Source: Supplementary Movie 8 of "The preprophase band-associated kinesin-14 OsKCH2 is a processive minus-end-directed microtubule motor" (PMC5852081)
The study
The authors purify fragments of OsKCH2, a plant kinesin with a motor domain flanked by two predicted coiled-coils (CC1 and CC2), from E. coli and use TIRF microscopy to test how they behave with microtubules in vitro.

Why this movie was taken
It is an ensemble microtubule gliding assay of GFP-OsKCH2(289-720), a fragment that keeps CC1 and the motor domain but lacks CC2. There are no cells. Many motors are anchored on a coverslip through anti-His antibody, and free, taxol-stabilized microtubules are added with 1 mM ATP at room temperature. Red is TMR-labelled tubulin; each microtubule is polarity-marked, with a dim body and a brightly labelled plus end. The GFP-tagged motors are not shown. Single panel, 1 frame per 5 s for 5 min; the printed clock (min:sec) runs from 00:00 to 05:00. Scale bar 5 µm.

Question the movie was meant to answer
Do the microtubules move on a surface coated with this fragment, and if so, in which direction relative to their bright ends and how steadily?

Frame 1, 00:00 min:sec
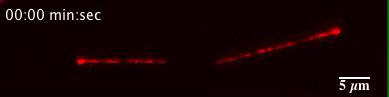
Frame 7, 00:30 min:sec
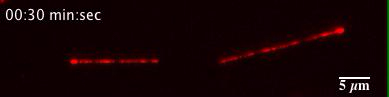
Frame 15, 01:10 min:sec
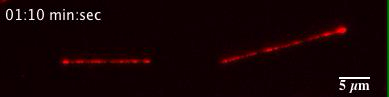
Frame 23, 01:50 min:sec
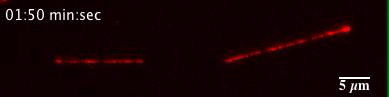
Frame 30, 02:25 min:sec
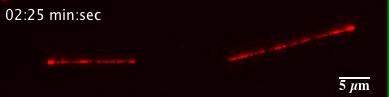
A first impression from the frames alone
Motor teams lacking CC2 sustain plus-end-leading gliding at a speed close to that of motors that keep CC2. Seen: both filaments glide toward their bright caps for 5 min with no resolved reversal or detachment. The shorter averages about 30 nm/s and the longer about 19 nm/s. They move in opposite directions, so shared flow or drift cannot be the cause. By the earlier notes, the fragment that keeps CC2 glides microtubules at about 29-33 nm/s in Movie 2, and single molecules of this fragment make no long runs in Movie 9. Inference: CC2 is not needed for stepping direction or team force, and may matter mainly for keeping a lone dimer on its track. Surface tethering and numbers would then stand in for what CC2 supplies. The shorter filament matches the CC2-containing speed but the longer one does not, so 'same speed' rests on one filament.

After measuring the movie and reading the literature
Motors lacking CC2 glide microtubules, but unevenly
A rice motor fragment that the authors found cannot walk far alone still pulled both filmed microtubules for five minutes when many copies worked together, but only one of the two moved at the speed seen with motors that keep the missing segment.

Three tests the speed claim needs could not be run: matched motor density, many filaments per fragment, and a dilution series. There is one movie per fragment and the motors are not shown.

What is seen is clear. Many copies of a rice kinesin-14 fragment lacking the CC2 segment were fixed to glass, and 2 of 2 microtubules glided over them for five minutes, bright plus end first, in opposite directions, without a backward step in any 10- or 20-second window. The short one averages 31.7 nm/s and the long one 19-20 nm/s. Sideways shifts are too small for drift to explain the difference.

The first reader missed that the motion is uneven. The long filament speeds up from about 14 to 26 nm/s. Over 20 seconds the speeds scatter by about 6 nm/s, against 1.5 and 2.3 in single filaments of Movies 2 and 12. Sparse or partly inactive motors could do this; CC2 loss is not shown to, because the nonprocessive charge mutant glides evenly.

The interpretation is half right. That this fragment fails to walk alone but glides filaments in teams with normal direction is in the source paper: Fig. 4a is this field, Fig. 4b the failed single-molecule runs. My Movie 9 kymograph agrees but lacks a positive control. The added claim, a speed close to that of motors with CC2, rests on 1 of 2 filaments: one lies in the 29-32 nm/s range of four Movie 2 filaments, the other does not. The other CC2-defective fragment, with four charges neutralised, glides at about 81-87 nm/s in 2 of 2 filaments, and its figure gives about 83. Team force was not measured, and how numbers replace CC2 is untested.

The nearest precedent I opened is KlpA: losing a nonmotor microtubule-binding tail removes processivity but gliding stays at 287 instead of 309 nm/s. Tail-less Ncd also glides steadily fast at all filament lengths. What is left as new is a two-filament speed estimate for a rice motor.

A different reading is more interesting but weak: CC2's charges may hold a lone motor on its track yet restrain a team. Motors with CC2 glide at about 31 nm/s but walk alone at 115 nm/s, and the charge mutant glides 2.7 times faster. The complete deletion in this very movie is slow, which speaks against it, and a time-label conflict between Movie 6 and Supplementary Fig. 5f removes the OsKCH1 comparison. I give it 20%. Gliding speed against measured motor density for intact, deleted and charge-neutralised fragments, with ATPase rates, would decide.

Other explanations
1. Motor density or active fraction sets speed and unevenness. Motors 'properly diluted', no number. Fits both the split and the fluctuation; untested; about 45% as main cause of the 31/19 split.
2. A few rigor-bound motors or surface sticking hold back the long filament early. Fits the speed-up and the change of angle in the first frames; untested; about 35%, overlaps with 1.
3. Deleting residues 721-767 harms stepping as well as track binding, offsetting a speed-up from losing the CC2 charges. Would reconcile Movies 8 and 10; about 25%; needs ATPase data.
4. Drift or flow: rejected as cause of motion and of the split.
5. Wrong time base: Movie 8 agrees with Fig. 4a at 0, 150, 300 s. Movies 10 and 12 agree with their montages. Movie 6 does not: Supplementary Fig. 5f labels the views 0, 300, 600 s where the clock reads 0, 150, 300 s.

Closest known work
Nearest: PMC5216134, KlpA (opened at passages). Deleting a nonmotor microtubule-binding tail abolishes processivity yet gliding is 287 instead of 309 nm/s. Same principle; differs in an N-terminal tail, fungal motor, and a tail that also sets direction. Left as new: only a speed estimate from two filaments of a rice fragment, and its unevenness.
PMC5852081 (opened, source): same movie and qualitative claim; no gliding speeds found.
PMC5992172, Ncd (opened at passages): tail-less Ncd, a nonprocessive type, glides at 269 nm/s independent of filament length, with force measured.
PMC7015671, kinesin-5 (opened at passages): deleting the tail speeds single particles about fourfold at 25 mM KCl, 7 to 32 nm/s; bears on the novel case, other motor and assay.
PMC4338441 and PMC9474454: abstracts only; Kar3 foothold for processivity, and anchoring geometry of kinesin-14.

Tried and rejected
'CC2 loss makes gliding uneven' was considered and not kept: the charge mutant, also nonprocessive, glides evenly (83-87 nm/s in 9 of 9 windows for filament A), and a Movie 2 filament with CC2 has one slow final segment (16.3 nm/s; possibly tracker confusion where filaments overlap). Steadiness was measured in only one filament each for Movies 2 and 12.
Centroids gave 28.3 and 14.6 nm/s and some backward 20-s steps, from brightness redistribution as the cap dims; the trailing end of the long filament had one -2 nm step. End, cap and speckle tracking agree and were used.
The cap tracker lost the Movie 10 filament (last minute 9.7) and Movie 6 filament B. In Movie 10, filament B gave 0-30 then 73 nm/s while entering the view. The last Movie 6 correlation (-11.4) follows a crossing. The Movie 12 spot moved 2 px and was not usable as a drift marker. Movie 3 could not be opened (five-movie limit), so the Movie 9 kymograph has no positive control of its own.

